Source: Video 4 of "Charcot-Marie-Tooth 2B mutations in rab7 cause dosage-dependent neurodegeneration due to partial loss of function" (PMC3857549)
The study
CMT2B is caused by mutations in rab7, which encodes a small GTPase that regulates endolysosomal degradation. The authors express normal and mutant Rab7 proteins in flies and test what each does in sensory and motor neurons.

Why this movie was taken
It is the wild-type Rab7 reference, filmed at photoreceptor terminals, in a series comparing Rab7 variants in the eye and at terminals. Pupal eye-brain complexes (20–30% of pupal development) were dissected, kept in culture medium and agarose, and imaged live on a resonant-scanning confocal microscope. Green is Venus-tagged wild-type Rab7; red is spin-RFP, a marker of lysosomes. Yellow or orange means both signals overlap. Single panel. The methods give 30 s between 3D scans and a voxel size of 0.096 × 0.096 × 0.5 µm; no clock or scale bar is printed, and the file's playback timing and final pixel size are not stated.

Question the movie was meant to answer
Where are the Rab7 and spin signals in photoreceptor terminals, and how do they behave relative to each other over time?

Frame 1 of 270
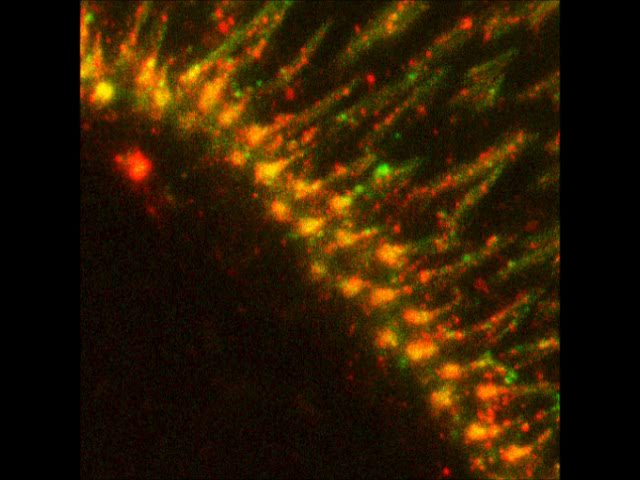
Photoreceptor axons run from the eye into the developing optic lobe and end in an orderly array of terminals. At 20–30% of pupal development these endings are still maturing and have membrane and receptors to turn over. Rab7, in its GTP-bound form, is known to sit on late endosomes, where it recruits the machinery for fusion with lysosomes and for motor-driven transport; GDP-bound Rab7 can be extracted to the cytosol. Spin is a membrane protein of late endosomes and lysosomes, so the two markers should meet where cargo moves into degradation. The movie will test whether wild-type Rab7 and spin stay together, move together or separate, setting a baseline for the CMT2B variants.

Already, the terminals concentrate both markers: a curved row of endings is filled with overlapping signal, while the axon shafts behind them carry weaker, diffuse Rab7 studded with discrete spin puncta. This suggests the endings hold a large degradative pool, probably many crowded compartments, which overlap alone cannot resolve into shared membranes. Segregation also exists: a few round bodies carry mostly Rab7, many small puncta mostly spin, and one large spin-rich body lies beyond the terminal row, its cell of origin unclear. One frame cannot show which compartments move.

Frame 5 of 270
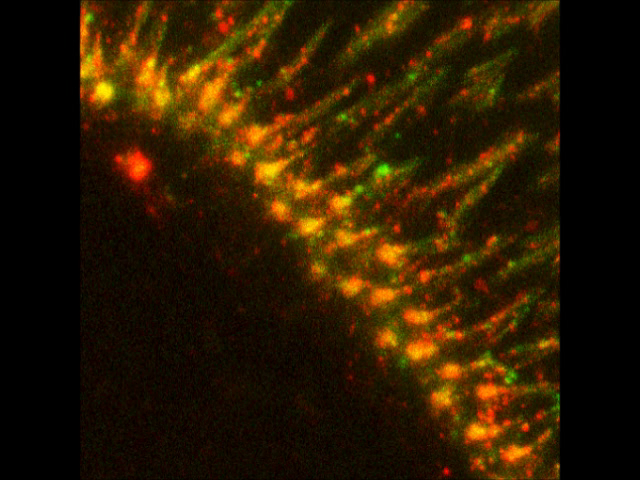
The endolysosomal compartments do not visibly change over this interval. The joint Rab7 and spin pools stay in the terminals, the Rab7-rich bodies near the row keep their place, and even the smallest spin puncta along the axon shafts sit exactly where they were.

This does not show that the organelles are stationary. In other neurons, small late endosomes and lysosomes often shift noticeably within 30 s, and here even the fine grain of the signal looks almost the same, so these frames probably repeat a single scan. Whether Rab7 and spin travel together is therefore still untested, and the absence of any fusion, separation or transport should not yet be read as stability of the wild-type compartments.

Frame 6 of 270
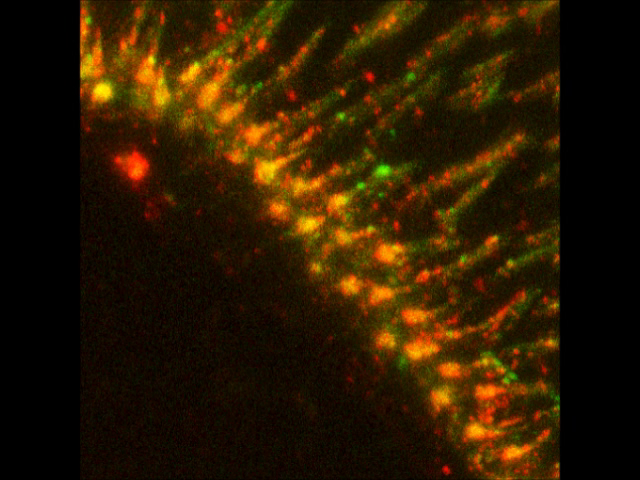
The photoreceptors hold their main degradative pools in the terminals while the smaller compartments along their axons rearrange. Every large ending keeps its joint Rab7 and spin signal, but the spin puncta in the shafts are redistributed: a bright one far up an axon is gone from its place, and others appear or brighten elsewhere. Some have probably been carried along microtubules by motors; drift through the focal plane could explain others. With one step this large, individual puncta cannot be matched, so direction and speed remain unknown.

The Rab7-rich compartments behave more steadily. The largest stays in its place beside the terminal row and gains no obvious spin, while its small neighbour shifts only slightly and another small Rab7 spot becomes distinct nearby. Rab7 and spin can therefore mark separate compartments for longer than one scan, with no fusion seen. The abrupt change supports the earlier suspicion that the preceding frames repeated a single scan.

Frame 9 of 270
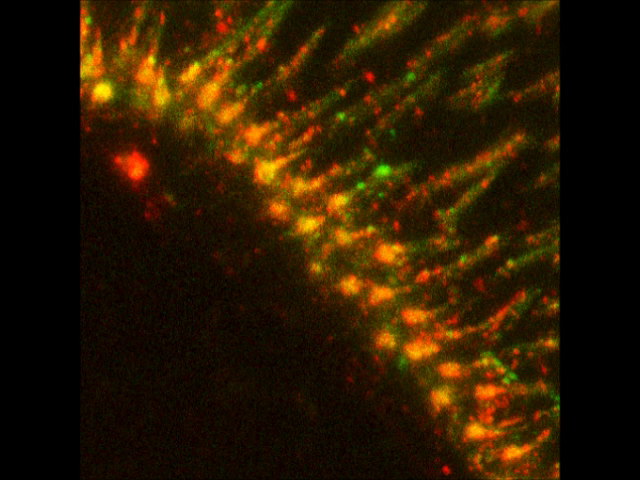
The photoreceptor compartments show no change over this interval: the joint Rab7 and spin pools in the terminals, the Rab7-rich bodies beside them and even the smallest spin puncta in the axon shafts keep the same places and brightness. This is most likely one scan held over several frames, as in the opening stretch, so the stillness says nothing about how mobile these organelles are. If each scan fills about five frames, the rearrangement seen at frame 6 took roughly 30 s of real time rather than a single instant. That would leave ample time for motor-driven puncta to travel several micrometres, which fits the difficulty of matching them from one scan to the next. Whether Rab7 and spin travel on the same carriers remains open until the next real step.

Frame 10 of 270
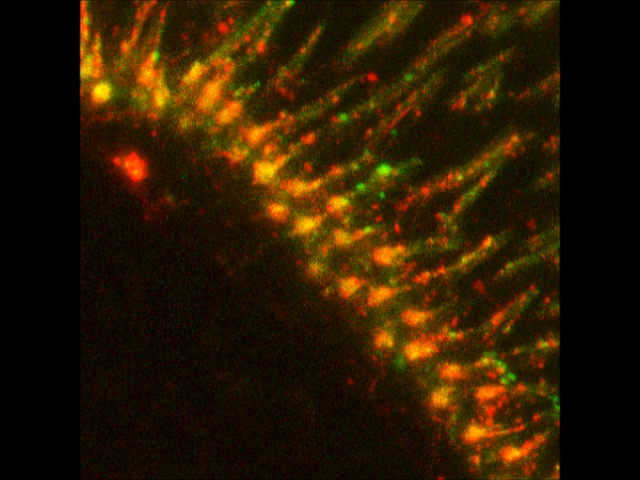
The axons again redistribute their small spin compartments while the terminals hold their joint Rab7 and spin pools, with only slight changes in outline. A bright spin punctum is now far up one shaft, and many smaller ones have changed position or brightness. Others stay put, so the spin population is probably a mix of mobile and paused lysosomes. In one axon, spin now forms a thin streak along the shaft with little distinct Rab7. This could be a tubular lysosome, or a punctum carried along microtubules and smeared as the stack was collected.

The Rab7-rich bodies barely move: the largest, its two small neighbours and the spots farther along the axons all persist. A spin punctum now lies against one of those spots without visibly merging, which could be contact or chance proximity. So the most changeable spin signals are not clearly paired with Rab7-rich bodies. This second step suggests scans last four to five frames.

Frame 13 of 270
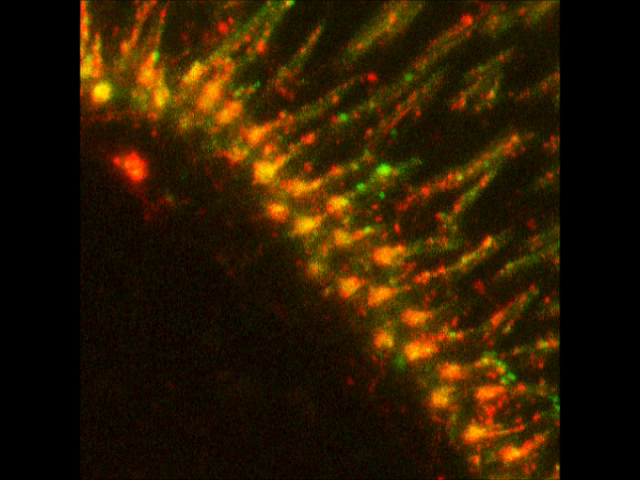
The photoreceptor compartments show no change since the last step: the joint Rab7 and spin pools in the terminals, the Rab7-rich bodies and the small spin puncta along the shafts all keep their places and brightness. This is most likely the same scan still being held, so it adds no time over which organelles could move. In particular, the persistence of the thin spin streak in one axon does not favour a stable tubular lysosome over a punctum smeared by transport, and the spin punctum lying against a Rab7-rich spot has not been shown to stay docked there. Both questions need the next real scan.

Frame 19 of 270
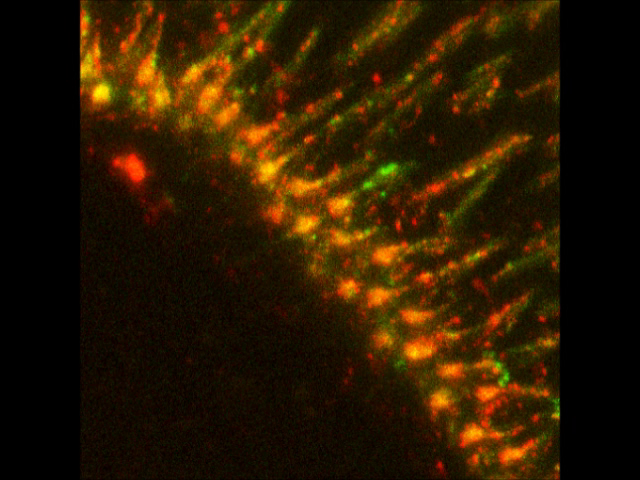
The axons keep sorting their degradative compartments into fast and slow pools through what look like two real scan steps. The spin streak followed earlier vanishes in the first step, while another appears in a neighbouring shaft and gives way to separate puncta in the second. Such brief streaks argue against a stable tubular lysosome and fit moving lysosomes smeared during acquisition, or short-lived tubules.

The largest Rab7-rich body is not rigid. It stretches from a round body into a rod along its axon, then keeps that shape, perhaps pulled by motors or formed by neighbouring Rab7 compartments coming together. A spin punctum sits at its axonal end for one scan and is gone by the next, leaving the rod without obvious spin, so this contact shows no lasting delivery of lysosomal membrane.

The Rab7 spot farther up an axon, previously beside a spin punctum, now overlaps with spin. That could be fusion or only close packing. The terminal pools persist.

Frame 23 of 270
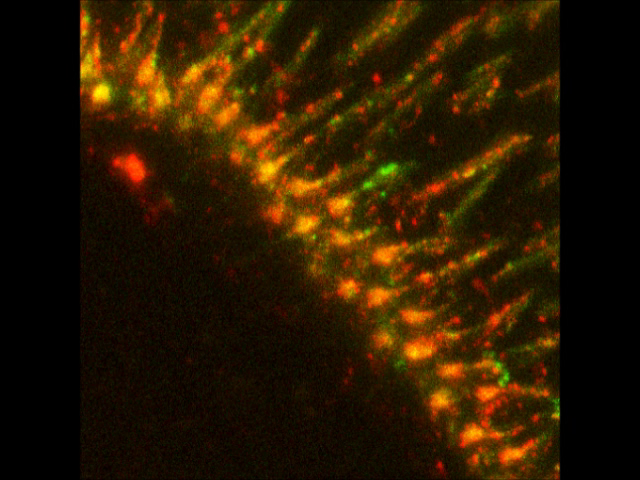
The photoreceptor compartments show no change over this interval. The joint Rab7 and spin pools in the terminals, the Rab7-rich rod and even the faintest spin puncta along the shafts keep their shape and place, so this is most likely one scan still being held. It therefore adds no evidence that the rod is stable, or that the Rab7 spot overlapping spin farther up an axon has fused with a lysosome rather than lying close to one.

The held scan does show that the Rab7 signal in the rod's axon is uneven: a bright elongated part lies on the shaft side, with a smaller spot toward the terminal, joined by weaker Rab7. Neighbouring late endosomes lined up in one axon would probably look like this, but a single body constricting or being stretched could too. Whether the two parts move together or separate in the next real scan would help distinguish these possibilities.

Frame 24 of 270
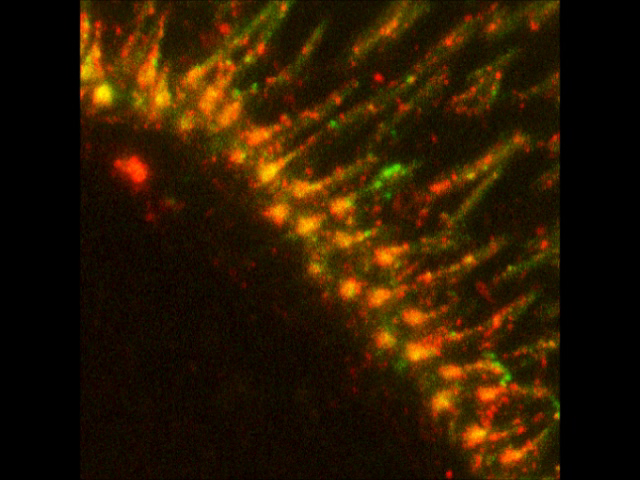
The two Rab7-rich parts in the rod's axon draw closer over what looks like one real scan step. The rod keeps its place, apart from a small shift shared partly with the neighbouring terminals, while the smaller, now dimmer spot moves toward it from the terminal side. Unequal movement favours separate late endosomes over a rigid body, although a stretched compartment shortening again is possible. The rod still carries little spin.

Farther up a nearby axon, a Rab7 spot that overlapped spin now stands clear, with a spin punctum close by. If this is the spot followed earlier, its overlap was probably close packing or a brief contact rather than complete fusion.

Spin compartments are again more changeable: in the shaft beside the rod, a diffuse streak gives way to a compact, brighter body, probably clustered or paused lysosomes, and nearby puncta are rearranged. The terminals retain their joint pools.

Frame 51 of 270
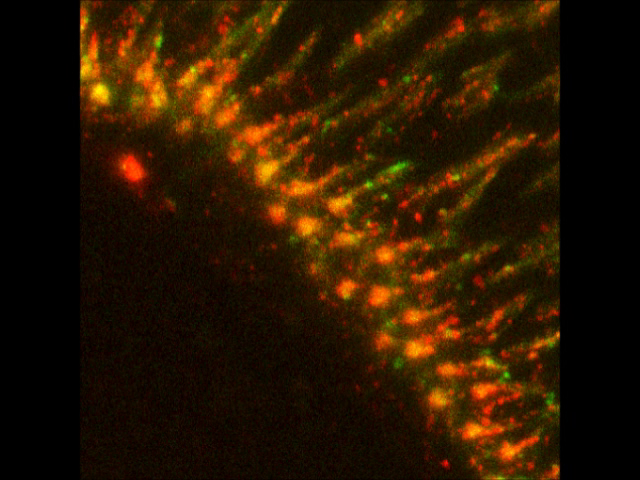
Over six scans, the photoreceptors keep their terminal pools while compartments in the shafts regroup. The Rab7-rich rod narrows and creeps up its shaft, its centre moving about a third to a half of its length away from the terminals, still with little distinct spin. Slow dynein-driven transport or growth at the shaft end could do this. The smaller Rab7 spot first stays close, then stands apart on the terminal side, becomes indistinct for one scan and reappears in the gap. The approach seen earlier was therefore not lasting fusion. Separate late endosomes within one axon fit best, although a thin tether or rotation of the rod could contribute. Its other small Rab7 neighbour hardly moves.

Spin compartments reorganise more: the compact body in the neighbouring shaft spreads out within about two scans and is replaced by a chain of puncta, as expected if a temporary lysosome cluster dispersed along microtubules. One bright punctum nearby then lingers for several scans, so some lysosomes pause.

Elsewhere, a curved Rab7-rich strand resolves into separate spots, and the spin-rich body beyond the terminals becomes more compact, which could reflect loss of a lobe or its movement out of focus.

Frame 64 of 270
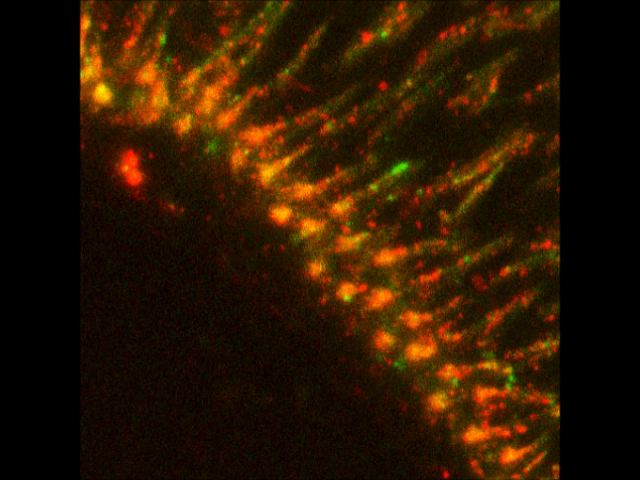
Over three scans, one axon carries a Rab7 compartment past lysosomes that stay still. A bright Rab7 spot appears near the terminal-side end of an upper shaft, reaches a spin cluster in the next scan and lies beyond it by the last, while the cluster keeps its place. If it is one organelle, it moved away from the terminals by about twice the Rab7 rod's length within a minute and took no obvious spin with it, so the two markers need not share a carrier.

The terminals keep their joint pools. The long-lived Rab7 rod hardly changes length; it thickens and brightens a little at its place, still with little distinct spin, while the separate spot on its terminal side gives way to weaker, mixed signal. Near the lower terminals, one Rab7 spot is joined by others and becomes a short chain, as if late endosomes were gathering or extending a tubule.

The spin-rich body beyond the terminals becomes two-lobed again, so its earlier compaction was probably rotation or two bodies overlapping rather than lasting loss of a lobe. A faint Rab7 patch appears outside the terminal row in the last scan, but several terminals shift and brighten too, so a small focal change may have revealed it.

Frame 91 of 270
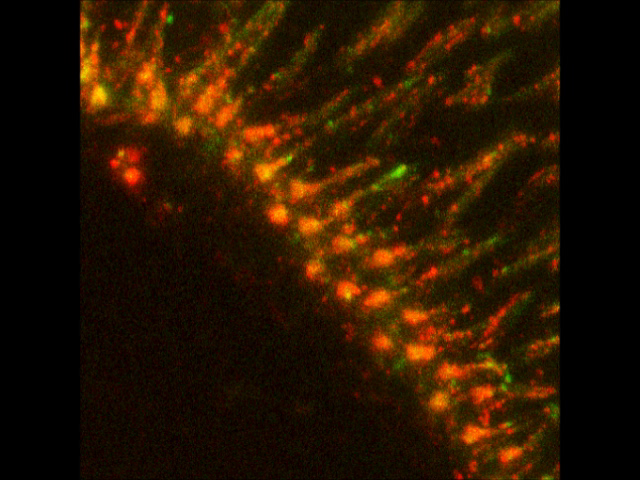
The axons move some Rab7-rich compartments while holding others in place, over six real scans. In an axon at the far end of the row, a small Rab7 spot shifts away from the terminals for two scans, then stays put. If it is one organelle throughout, it moved retrogradely and paused; in other cells, Rab7 recruits dynein through effectors such as RILP, a likely cause. In another axon, a Rab7 spot also moves up the shaft, slips back and is lost from view, so Rab7 movement is not uniform.

The rod-derived body remains at its place, changing length slightly, still with little distinct spin. This argues against quick conversion into a spin-rich lysosome. In the neighbouring shaft, spin compartments gradually extend into a nearly continuous file over the last scans, perhaps lysosomes queuing or tubulating.

The spin-rich body beyond the terminals resolves into several round parts, one carrying Rab7 too, so it is better seen as a cluster of lysosomes than a two-lobed body.

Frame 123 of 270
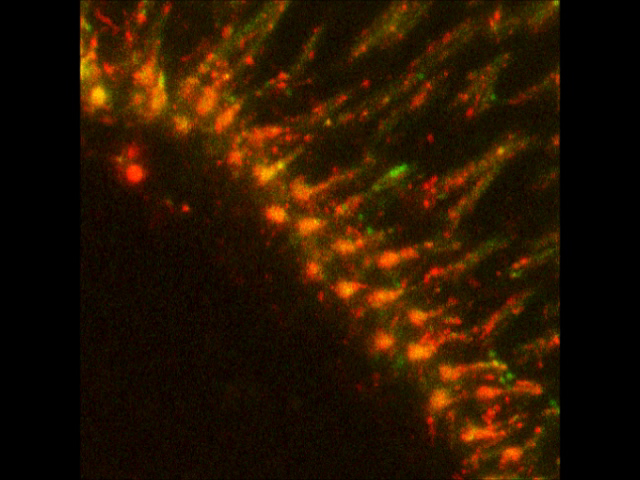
The photoreceptors keep some compartments spin-poor and others lastingly mixed, over seven scans. The rod-derived Rab7 body stays in its axon and changes length repeatedly, with small Rab7 spots or a weaker tail on its terminal side, yet it gains no lasting spin. Rab7 spots near the lower terminals also stay, regrouping into a short chain and then a small cluster, as if late endosomes were jostling while confined. By contrast, the Rab7 spot that had paused in an axon at the opposite end of the row moves farther from the terminals about midway and is lost from view in the next scan, probably carried on retrogradely or out of focus.

Along a lower shaft, small spots carrying both Rab7 and spin regroup but remain in view in almost every scan, fading somewhat by the end. This is too long for a chance contact, so fused or tightly packed late endosomes and lysosomes are more likely.

The spin file in the neighbouring shaft weakens at its shaft end and breaks into round puncta toward the terminals, favouring queued lysosomes over a stable tubule.

Beyond the terminals, one round spin-rich body comes to dominate the cluster as its neighbours dim. Lysosomal fusion could do this, but so could loss of neighbours from focus.

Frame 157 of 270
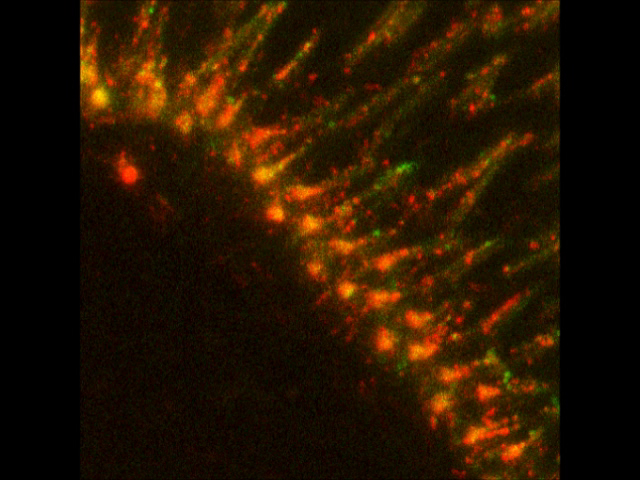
The photoreceptors hold selected Rab7 compartments in place while spin compartments turn over around them, across about seven scans. In one mid-row axon, spin puncta line up along the shaft and then scatter, leaving few behind. Meanwhile a Rab7 spot becomes distinct farther up and stays for several scans, even when a spin punctum comes near at the end. A paused late endosome among mobile lysosomes would explain this.

Spin can also form a lasting structure. In a lower shaft, an uneven spin file becomes a nearly continuous rod with little distinct Rab7, changing length but surviving several scans. My earlier case against tubular lysosomes therefore covers only the brief streaks; this rod could be a tubule or tightly packed lysosomes.

The rod-derived Rab7 body fluctuates, then ends dimmer and less compact without gaining spin, perhaps through dispersal, Rab7 release or a focal shift. Beyond the terminals, the spin-rich cluster shrinks to one main body with a small projection, by fusion or loss from focus. The joint terminal pools persist.

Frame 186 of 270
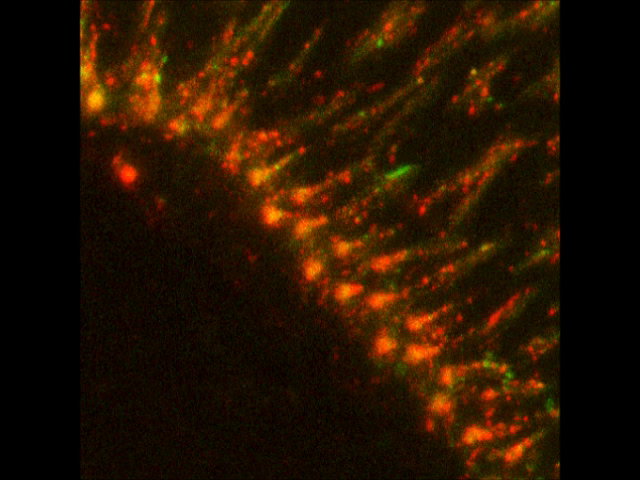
The photoreceptors keep Rab7 concentrated in a persistent, spin-poor late compartment while their lysosomes regroup, over seven scans. The rod-derived Rab7 body, dim and loose at the start, sharpens within one scan and ends as a narrow, bright rod in the same axon, still without distinct spin. Its earlier dimming was therefore not lasting dispersal or Rab7 release; reversible reshaping, regrouping late endosomes or a turn in focus fits better. The spin rod in the lower shaft also survives, changing outline without gaining much Rab7, so the two markers can each occupy lasting, separate structures.

Near the upper row, a terminal's joint pool opens into an arc of small round spin bodies over the last few scans. This supports the idea that terminals pack many lysosomes, although slight tissue movement may have helped reveal them. Spin puncta also cluster in shafts nearby, while a spin file in another axon is lost. Beyond the terminals, the projection briefly looks like a separate round body, weakening the case for complete fusion there.

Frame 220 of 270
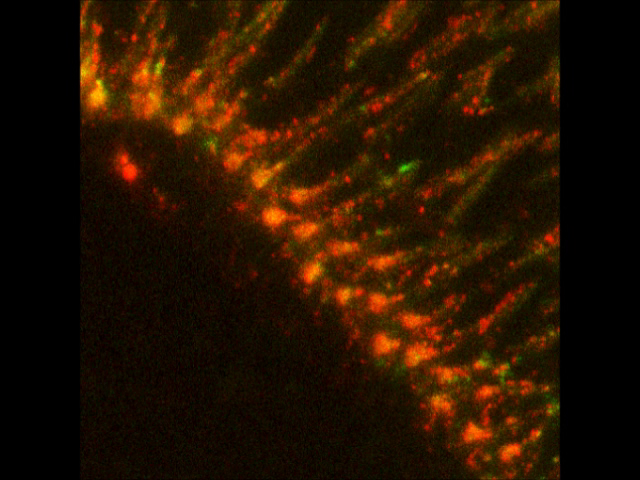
The long-lived Rab7 compartment meets spin-bearing membrane and loses more than half its length without becoming spin-rich, over seven scans. The Rab7 rod first lengthens toward the terminal. A spin punctum then lies on it for one scan, and in the next a spin streak runs from the rod toward its terminal side. Over the following scans the rod shortens to a compact body at the shaft end with little spin, while a dimmer patch carrying both markers remains on the terminal side. Some weak mixed signal was there before the contact. Part of the late endosome may have fused with a lysosome, or a lysosome may simply have passed along the same axon while the rod shortened for other reasons; the overlap alone cannot separate these.

In a nearby shaft, spin streaks appear in two separate scans and vanish each time, as expected of passing lysosomes, while a punctum close by stays near its place. The spin rod in the lower shaft survives but ends more beaded, favouring packed lysosomes over a uniform tubule. Beyond the terminals, the spin cluster resolves into two touching round bodies, arguing against its earlier complete fusion. The terminal pools persist.

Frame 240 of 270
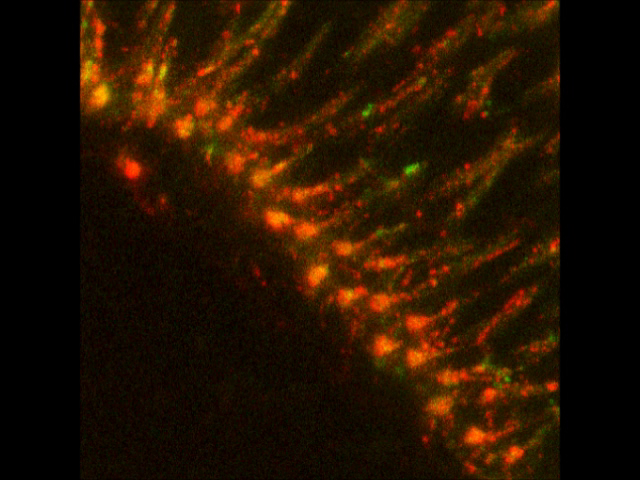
The photoreceptors keep Rab7-rich and spin-rich compartments in separate, lasting places, over five scans. The Rab7 body that earlier overlapped spin stays short. A mixed Rab7-spin spot lies against its terminal side for about two scans, the body dims for the next two, then it brightens at its shaft end with little spin, while the mixed patch persists more weakly. So that meeting did not convert the part that remains, though transfer of some contents cannot be excluded. In a neighbouring axon, a Rab7 spot sharpens over the last few scans while spin puncta remain nearby without merging, perhaps late endosomes gathering or Rab7 being recruited, or a spot coming into focus.

The spin rod in the lower shaft alternates between smooth and beaded, ending thicker at its shaft end. Beading alone therefore does not favour packed lysosomes, as I suggested; a tubule changing calibre also fits. In another shaft, a long spin streak appears only in the last scan, probably lysosomes in motion or a brief tubule.

Beyond the terminals, one of the two touching spin bodies fades early, a repeat of earlier losses better explained by rotation or focus than by fusion. The joint terminal pools persist.

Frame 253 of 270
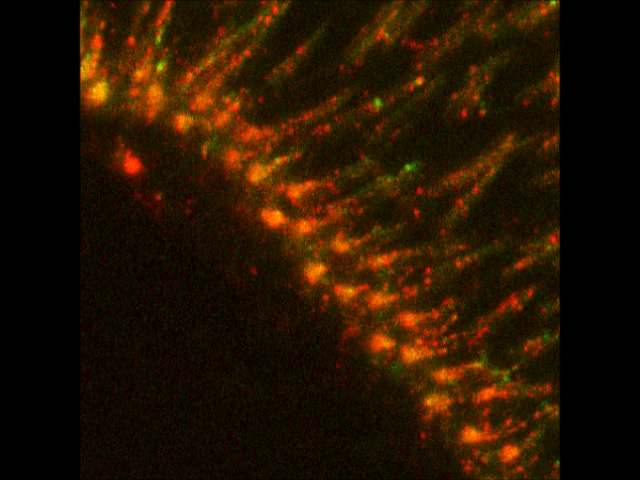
The photoreceptors move a Rab7 compartment along an axon while spin builds up in a mixed compartment farther along the same shaft, over three scans. The Rab7 spot beside the long-lived body, in two close parts at first, ends as one compact spot farther up its shaft, by about the length of that body once the slight drift of the terminals is allowed for. This suggests retrograde movement, perhaps dynein-driven, and late endosomes gathering. The spot itself stays spin-poor.

Higher in that shaft, a spot already carrying both markers stands still. As a spin streak forms against it, its spin signal rises by about two thirds and stays high, while its Rab7 holds or rises slightly. Lysosomes arriving and fusing or docking with a late endosome would explain this, though a focal shift could contribute.

The long-lived Rab7 body brightens for one scan, then ends smaller and dimmer. It has dimmed and recovered before, so this is not yet loss.

The spin rod in the lower shaft now divides into a main part and a separate piece on the terminal side. Packed lysosomes coming apart would do this, as would fission of a tubule. The long spin streak in another shaft is gone by the next scan, as expected of passing lysosomes. The joint terminal pools persist.

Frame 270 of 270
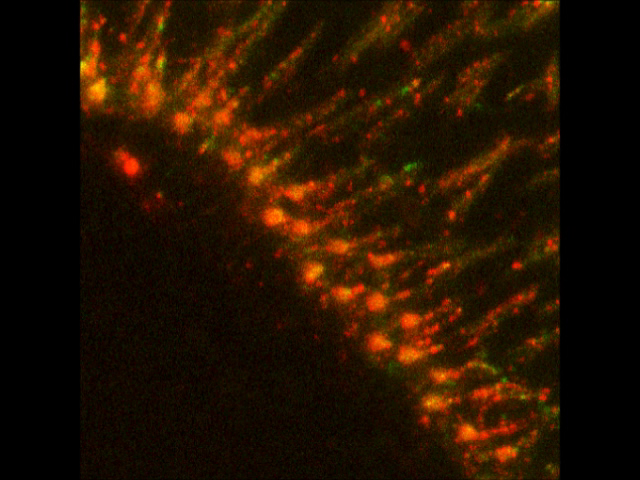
The axons close the movie with Rab7 and spin only partly coupled, over three real scans. The Rab7 spot beside the long-lived body weakens, then gives way to several spots along its shaft. It ends as a faint spot near the old place and a brighter one farther up, against the mixed punctum. Late endosomes separating, with some carried retrogradely, would explain this, so the gathering I suggested earlier did not last. The mixed punctum itself stays at its site and remains rich in spin while keeping Rab7.

The long-lived Rab7 body dims, recovers for one scan, then ends dimmer again as a short, spin-poor body, with a rounder mixed patch on its terminal side. The spin rod's two pieces become one long, beaded file again, so its division was not lasting fission. Near the lower terminals, clustered Rab7 spots give way to a thin, curved strand, probably a tubule or aligned late endosomes.

Across the movie, wild-type Rab7 and spin share stable terminal pools, while in the shafts most Rab7-rich compartments linger and spin compartments rearrange more freely. The brightest Rab7 body shortened but never became spin-rich, whereas one smaller mixed compartment gained spin and kept it, so the two markers can also come together lastingly.

